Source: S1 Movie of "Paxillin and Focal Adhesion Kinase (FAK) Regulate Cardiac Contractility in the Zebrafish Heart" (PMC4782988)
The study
The authors inject morpholino antisense oligonucleotides into one-cell zebrafish embryos to knock down Paxillin, an adaptor protein of focal adhesions, or its binding partner Focal Adhesion Kinase, and examine the embryonic heart. Contractility is assessed from ventricle diameters at the end of contraction and of relaxation.

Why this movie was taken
It is the control for the companion movies of knock-down embryos. It shows the heart region of one living control-injected embryo at 72 hours post fertilization. By the methods, the control should be a five-base-pair mismatch morpholino; the caption says only "control-injected", so which mismatch sequence is not certain. The image is a single panel of transmitted light, without fluorescent markers; movies were recorded on a Leica DM IL LED microscope. No clock, scale bar or labels are seen in the frames supplied, and the frame interval is not stated. The file has 903 frames, of which only about 350 are distinct, so many are repeats.

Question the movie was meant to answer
How do the heart chambers move, and how does blood flow, in a control-injected embryo at this stage?

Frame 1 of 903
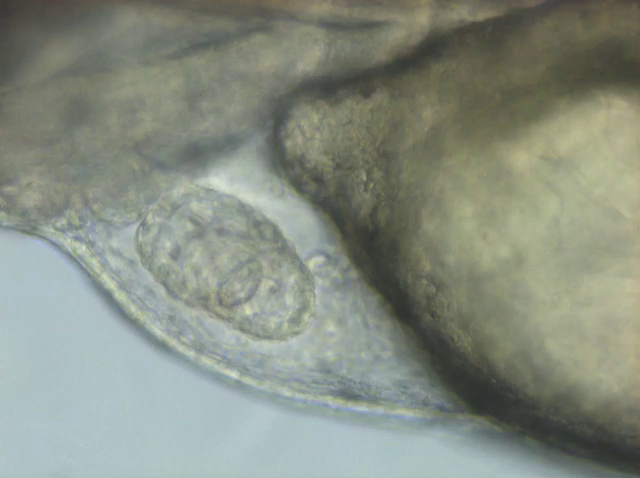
The embryonic heart hangs in the pericardial cavity between the head and the yolk. By 72 hours in zebrafish, it is known to be a looped, two-chambered pump: venous blood crosses the yolk into the thin-walled atrium, passes the atrioventricular canal into the thicker ventricle, and leaves through the outflow tract toward the gills and body. A depolarizing wave starts at the inflow and pauses at the canal, so the atrium contracts first and tops up the ventricle. Cardiomyocytes can shorten together only if their sarcomeres are anchored to neighbouring cells and to matrix; Paxillin and Focal Adhesion Kinase act at the matrix anchorages, which is why the authors remove them. This control embryo sets the baseline.

Here the heart is a plump, smoothly bounded oval, most likely dominated by the ventricle, its mottled interior probably combining wall myocardium and blood. The curved outlines inside it may be the lumen edge or an overlapping part of the loop; atrium and ventricle cannot be separated with confidence yet. The rounded shape would suit a filled chamber, but one frame cannot fix the phase of the beat. Clear fluid surrounds the heart, and the pericardial wall is not obviously ballooned, so there is no sign of marked oedema, a common consequence of pump failure.

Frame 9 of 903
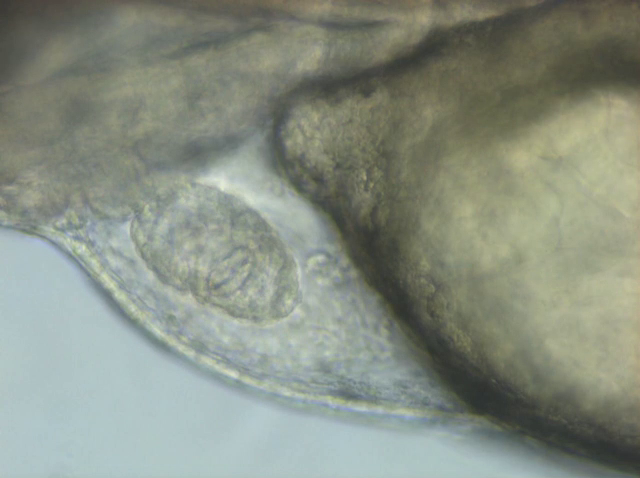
The ventricle, as the main oval most likely is, is contracting. Its outline shrinks in both length and width, and its free end near the yolk pulls back toward the head while the yolk and body wall stay still, so the embryo is not simply drifting. Most of the withdrawal comes early, followed by a slower tightening. The first frame was therefore an earlier, less contracted stage, though whether the chamber was then full cannot be told until a filling is seen.

Underneath, calcium released in the cardiomyocytes is probably driving their sarcomeres to shorten together, with cell-cell and matrix anchorages turning that into inward wall motion. The clearer interior spaces give way to a denser, more even texture, as expected if the wall thickens and blood is expelled, though no blood cells can be followed out. Just beyond the head end, where the outflow tract should lie, a rounded outline bulges during the early squeeze and begins to recede by its end, as an elastic outflow tract taking up ejected blood would. The inner ring narrows, then looks somewhat wider again; it may be a lumen or canal edge, or a fold moving through focus. The atrium is still not clearly resolved, so its timing relative to the ventricle remains open.

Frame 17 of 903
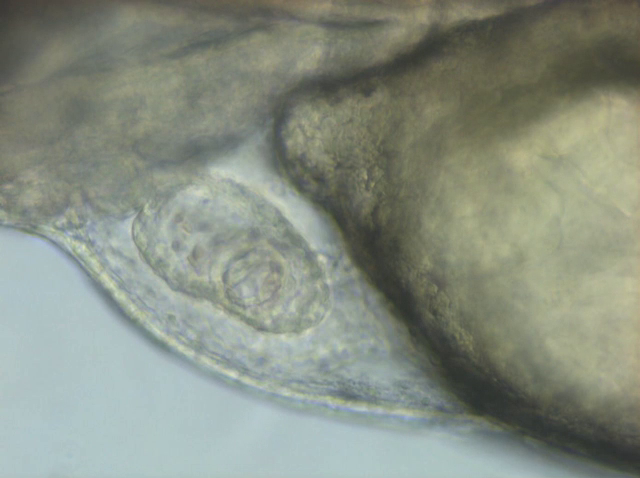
The ventricle finishes its squeeze and then relaxes and refills. Shortening is not uniform: the yolk-facing wall first pulls further inward, making the chamber narrower, while its free end already edges back toward the yolk. The earlier dense state was therefore not its narrowest point. The chamber then widens and lengthens, and a clear lumen opens inside a distinct wall. Dark specks in the lumen near the head end are probably blood cells, though their path cannot be followed.

Beneath this, cardiomyocytes are probably clearing calcium into the sarcoplasmic reticulum, releasing their crossbridges so that incoming blood and elastic recoil stretch the wall. The internal ring, folded and narrow before, becomes wide and nearly round as the chamber fills. That favours the atrioventricular canal seen nearly end-on, although a ring of wall coming into focus remains possible. Atrial contraction would be expected to contribute to filling, but the atrium is still not clearly resolved.

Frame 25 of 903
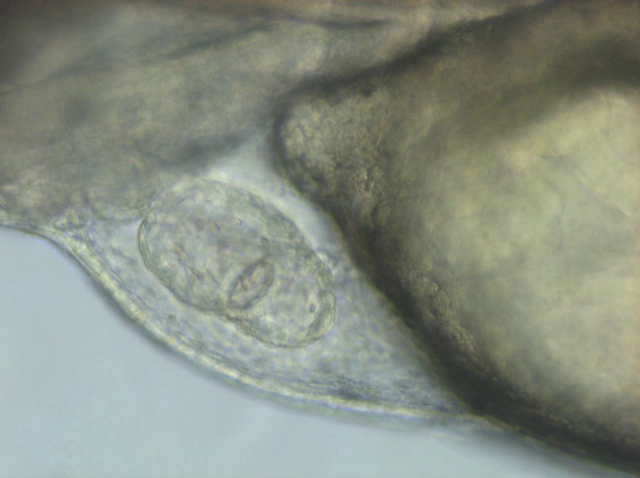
The heart completes its filling and then begins to eject. The head-end compartment swells to its widest, with a thin, stretched wall around clear plasma, in which separate oval and spindle-shaped bodies, almost certainly primitive red cells, can now be seen. It then narrows and becomes crowded again, while the yolk-side compartment stays extended and becomes rounder, with a shallow notch between them.

Two other changes come with that first narrowing. The rounded outline beyond the head end, which had receded during filling, bulges out again, probably the elastic outflow tract distending with ejected blood. The ring collapses from round to a thick-lipped slit. A narrowing head end, a filling outflow tract and a shutting ring fit together if the head end is ventricle and the ring its atrioventricular canal, seen nearly end-on and squeezed or closing as ejection starts. The ring could also look narrower because the heart turns, and it cannot be proved to be a closing valve, because no red cell is tracked through it.

Why the yolk side stays rounded is less clear. It may be part of the same ventricle, bulging while blood shifts within it or as the chamber rotates. An atrium lying there would be expected to be small when the ventricle is full, yet both compartments have just filled together.

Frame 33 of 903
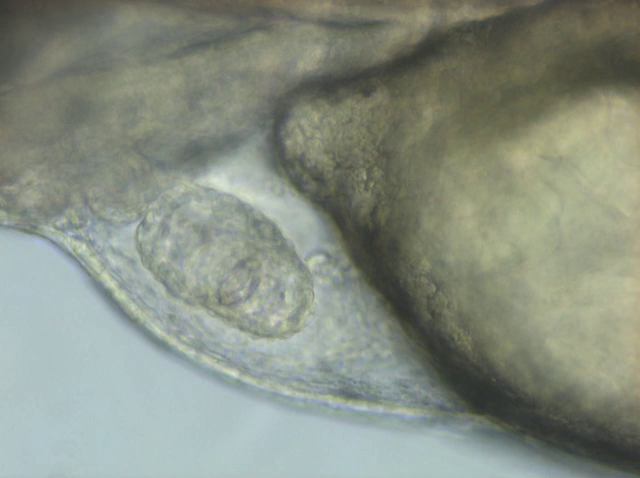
The ventricle carries its squeeze through the whole oval. The head end had already begun to narrow; now its yolk-facing flank and the yolk-side free end draw in together, the yolk side folding inside while some red cells still show as separate bodies at the head end. The heart becomes smaller and denser, its notch is smoothed out, and its free end withdraws from a small round body that stays put beside the yolk.

The rounded outline beyond the head end stays distended throughout. Known fish anatomy places a compliant outflow tract there that expands to take up ejected blood (PMC8596013), so this supports a ventricle toward the head. Because the two compartments now shrink together rather than in turn, the yolk side is probably part of that ventricle and not an atrium. The atrium may then be the faint, mottled material between the free end and the yolk, out of focus; this texture occupies the space the free end leaves.

The ring widens from its thick-lipped slit to an oval and then becomes indistinct, as a canal might when contracting wall folds over it. No red cell can be followed through it, so flow direction remains inferred.

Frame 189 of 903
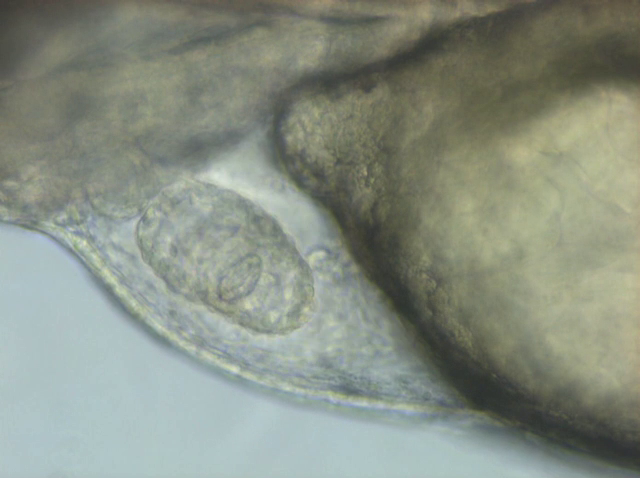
The heart is in a stable working state: after several beats, the control ventricle still passes through much the same sequence, with no visible loss of filling or emptying, and is now partway through a contraction. Shortening takes more than half of each beat, until the chamber is dense and narrow. Refilling takes only about a fifth of it, and separate red cells again lie in clear plasma at the head end. Each beat is caught in only about eight different images, so the true speed of filling stays unknown, but it is quicker than emptying. Calcium clearance, elastic recoil and blood pushed in from the atrium probably combine to make it so. The pericardium has not ballooned.

The ring also repeats its changes: round at filling, a thick-lipped slit as contraction starts, then a folded oval. It stays visible through the squeeze, so a permanent structure such as the atrioventricular canal fits better than a passing fold.

The rounded outline beyond the head end is flat while the oval fills, bulges as the head end begins to narrow and is still distended now. That it repeats in step with the beat makes a chance focus shift unlikely and supports an outflow tract fed by a ventricle at the head end. Flow direction is still inferred, since no red cell is followed into it.

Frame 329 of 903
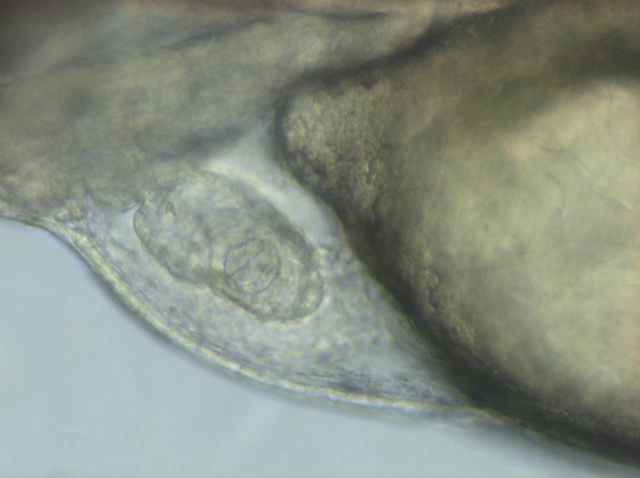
The control heart keeps its working cycle: after many more beats, its myocardium still empties and refills strongly, with no visible loss of excursion and no pericardial swelling. At this moment the ventricle is in early filling. The free end has just extended back toward the yolk, and the narrowed body is widening again.

The rounded outline beyond the head end has receded with this filling, after being distended while the head end narrowed earlier in the beat. An outflow tract drains toward the gills once ejection stops, so the head end still reads best as ventricle. From full distension the thin-walled head end narrows first and the yolk side, behind a notch, shortens later. That order alone could suggest an atrium leading, but the outflow tract fills during the head-end narrowing, which an atrium could not do directly. The yolk side shows a thick rim as it refills, as ventricular wall would.

The ring is widest now, with folds across it, having been a thick-lipped slit as the head end began to contract. An atrioventricular canal opening in early filling would explain the width, though tilting could contribute. A spindle-shaped red cell, or successive ones, lies at the head end through the late squeeze, so some blood probably remains there.

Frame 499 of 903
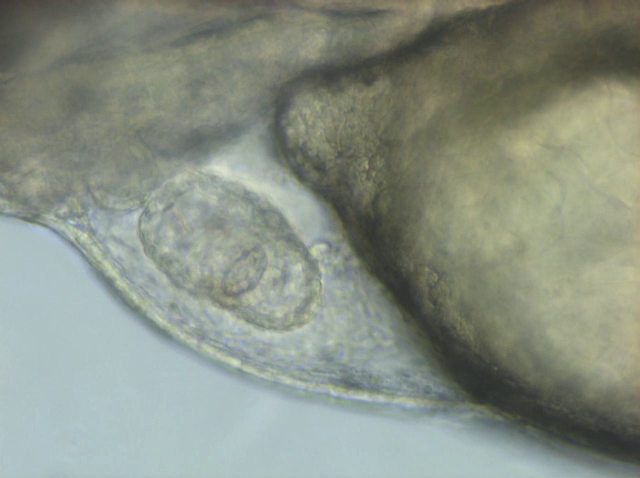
The control heart holds its working state: many beats later, the myocardium still empties to a dense, narrow body and refills fully, with no visible loss of excursion and a pericardium that has not swollen. The ventricle is now early in contraction. The head-end wall has drawn in around its lumen, whose separate red cells have blurred into a crowded texture, while the yolk side has only begun to shorten.

The outflow tract outline again bulges just beyond the head end, having been flat while the chamber filled a few images earlier. Blood ejected by the head-end chamber distending that elastic tract is the simplest explanation, and it supports ventricle there. The ring then behaves as its atrioventricular canal should: wide and round as the ventricle fills, and squeezed to a slit as the outflow tract begins to distend, which would limit backflow. In younger zebrafish hearts, before valves mature, blood is known to reverse through this canal (PMC2773122). Tilting could still account for part of the narrowing, and no red cell is followed through either opening.

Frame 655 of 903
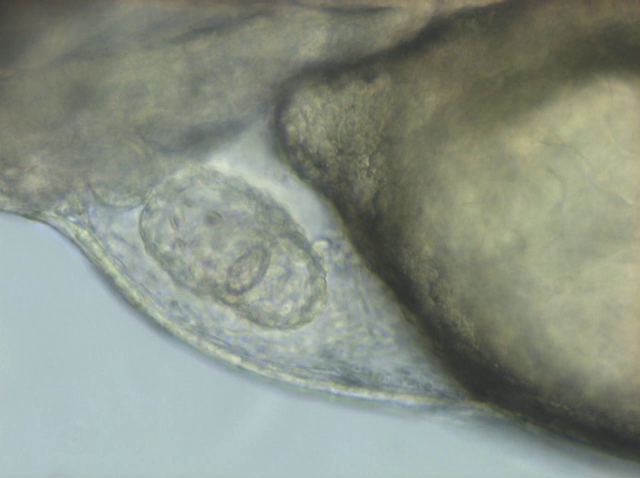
The control heart is still in its steady state: the ventricle empties and fills as strongly as in earlier beats, and the pericardium remains unswollen. The embryo is again early in contraction, at nearly the phase of frame 499, with the head-end wall drawing in around separate red cells while the yolk side stays extended.

The beat shows an order within the oval. The head end opens first after the squeeze, its clear lumen widening while the yolk side is still small and thick-rimmed; it also narrows first. The offset is short, and both compartments are then full together and later small together. An atrium and a ventricle would be expected to swap volume, so these are more probably two regions of one ventricle relaxing and contracting slightly apart, or turning as they do so. The outline beyond the head end is flat during the filling and bulges again as the head end narrows, which keeps the outflow tract, and so the ventricle, at the head end.

The ring goes from round at filling to a thick-lipped slit while the head end still holds many red cells, so it narrows before the chamber empties, about when the outflow tract starts to distend. Canal muscle or pressure on its lips could do this; tilting could contribute.

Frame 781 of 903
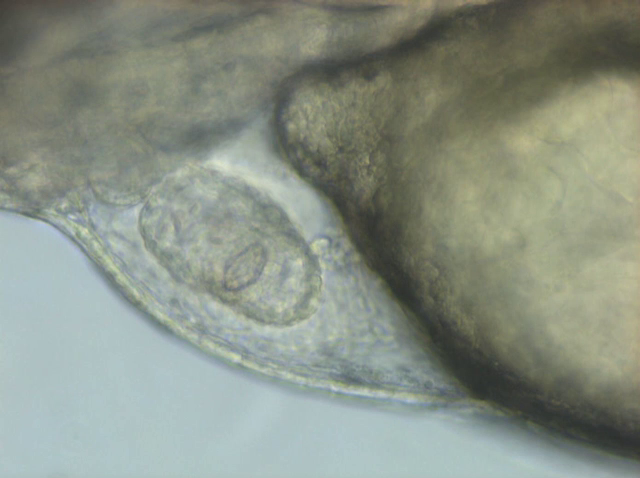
The control heart is still in its steady state: the ventricle again empties to a dense, narrow body and refills fully, and the pericardium remains unswollen. The embryo is slightly further into contraction than at frame 655, with the whole oval a little smaller and most head-end red cells lost in a crowded texture. The outflow tract outline beyond the head end is distended again.

This cycle separates two filling steps. The head-end lumen and the ring are already wide open while the yolk side is short and thick-rimmed; the yolk side then lengthens as the ring narrows, and the ring is a slit by the time the head end draws in. If the ring is the atrioventricular canal, blood probably enters the ventricle while it is wide and first spreads the head end, then the yolk-side free end, before the canal shuts. Relaxation that reaches the yolk-side wall later would give the same order.

The atrium itself is not outlined. Faint mottled material, probably blood seen out of focus, lies between the free end and the yolk and takes up the space that the shortening ventricle vacates, which is where a thin-walled atrium refilling from the veins would be expected.

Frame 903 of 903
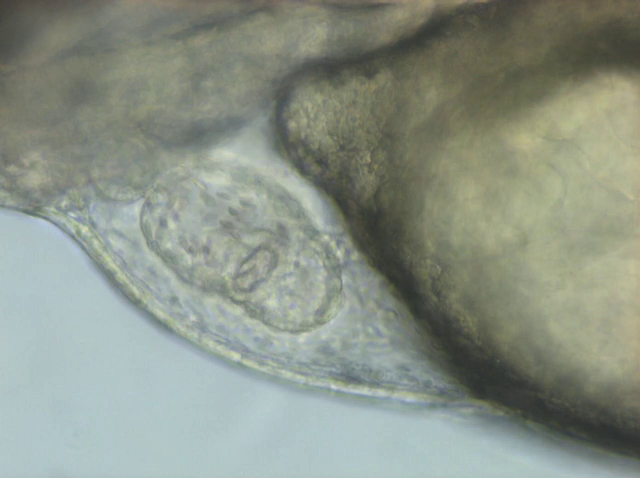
The control heart is near full distension as the recording ends, and it has emptied and refilled strongly to the last beat. Its head-end lumen has reopened around clear plasma and many separate red cells, and the rounded yolk-side compartment extends beyond the notch. The pericardium is still not swollen, and the yolk-facing wall of the ventricle still moves through the same distance per beat as at the start, so the control shows no visible pump failure.

The squeeze just before shows how the myocardium does this work. As the lumen narrows, a dense, thick wall appears along the yolk-facing flank and around the free end, then thins again on filling. Shortening cardiomyocytes keep nearly constant volume, so they should thicken inward, although wall rotating into profile could add to this. Spindle-shaped red cells remain at the head end late in the squeeze, again suggesting incomplete emptying.

The ring is already thick-lipped while the head end is still nearly full, and the outflow tract outline, flat late in the squeeze, is already bulging. The canal therefore seems to narrow at the start of ejection. Ventricle toward the head is now well supported; flow through the ring is not shown, because no red cell can be followed through it.

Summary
The embryonic heart is a two-chambered muscular pump. Cardiomyocytes, coupled electrically and anchored to one another and to matrix, shorten in sequence, then relax so that blood refills the chambers. In this control, the myocardium kept a regular rhythm: 29 refillings, one per about 31 frames, with no drift in pace. The real heart rate is unknown because the frame interval is not given, and repeats leave only about eight different images per beat.

The sharply seen oval is most probably the ventricle. It fills in about a fifth of the beat and shortens for more than half of it, becoming roughly a quarter narrower and also shorter. The outflow tract outline beyond its head end bulges as the head end starts to narrow (frames 25, 499 and 903), stays distended in mid-contraction (frame 189) and is flat or receding at refilling (frame 329). The ring, probably the atrioventricular canal, is widest early in filling and a thick-lipped slit when the outflow tract begins to distend. Red cells separate in clear plasma during filling and crowd during the squeeze. Wall excursion did not decline, and the pericardium never ballooned. Head and yolk shifted slowly together, so the embryo drifted.

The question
The movie answers the question partly. It shows clearly that the ventricle contracts and refills strongly and regularly: compare the heart near full distension at frames 25 and 903 with mid-contraction at frame 189. Its head-end and yolk-side parts move slightly out of step but fill and empty together, so they are probably regions of one chamber. The atrium is not outlined; out-of-focus mottled material between the free end and the yolk is its likeliest place. In the companion Focal Adhesion Kinase knock-down, a similar oval with a ring hangs from the head, and a separate mottled, thin-walled chamber joins it to the yolk, which supports this. Blood flow is answered indirectly. The outflow tract swelling in step with contraction points to forward ejection toward the head, but no red cell can be followed through an opening, so backflow and ejected volume are not shown. One control alone cannot show what Paxillin or Focal Adhesion Kinase contributes; both companion knock-downs have the ballooned pericardium that this embryo lacks.

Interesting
1. The ring becomes a slit at about the moment the outflow tract starts to distend (frames 25, 499 and 903). An atrioventricular canal narrowing as ejection starts would limit backflow, which is known in zebrafish hearts before valves form (PMC2773122). I am fairly confident it is the canal, less so that it closes, since tilting could look similar. High-speed light-sheet imaging of labelled endocardium and red cells would test this.

2. The head end opens before the yolk side lengthens and narrows before it shortens (leading up to frames 655 and 781). The offset is clear, but its cause is not: blood shifting inside the ventricle, uneven activation or rotation could each give it. Calcium imaging with a ventricle-specific reporter would separate these.

3. The wall appears to thicken late in the squeeze while some red cells remain (just before frame 903), suggesting inward cell thickening and incomplete emptying. Confidence is low to moderate, because rotation could contribute. Three-dimensional wall and volume measurements, compared with the knock-downs, could show whether thickening depends on matrix anchorage.

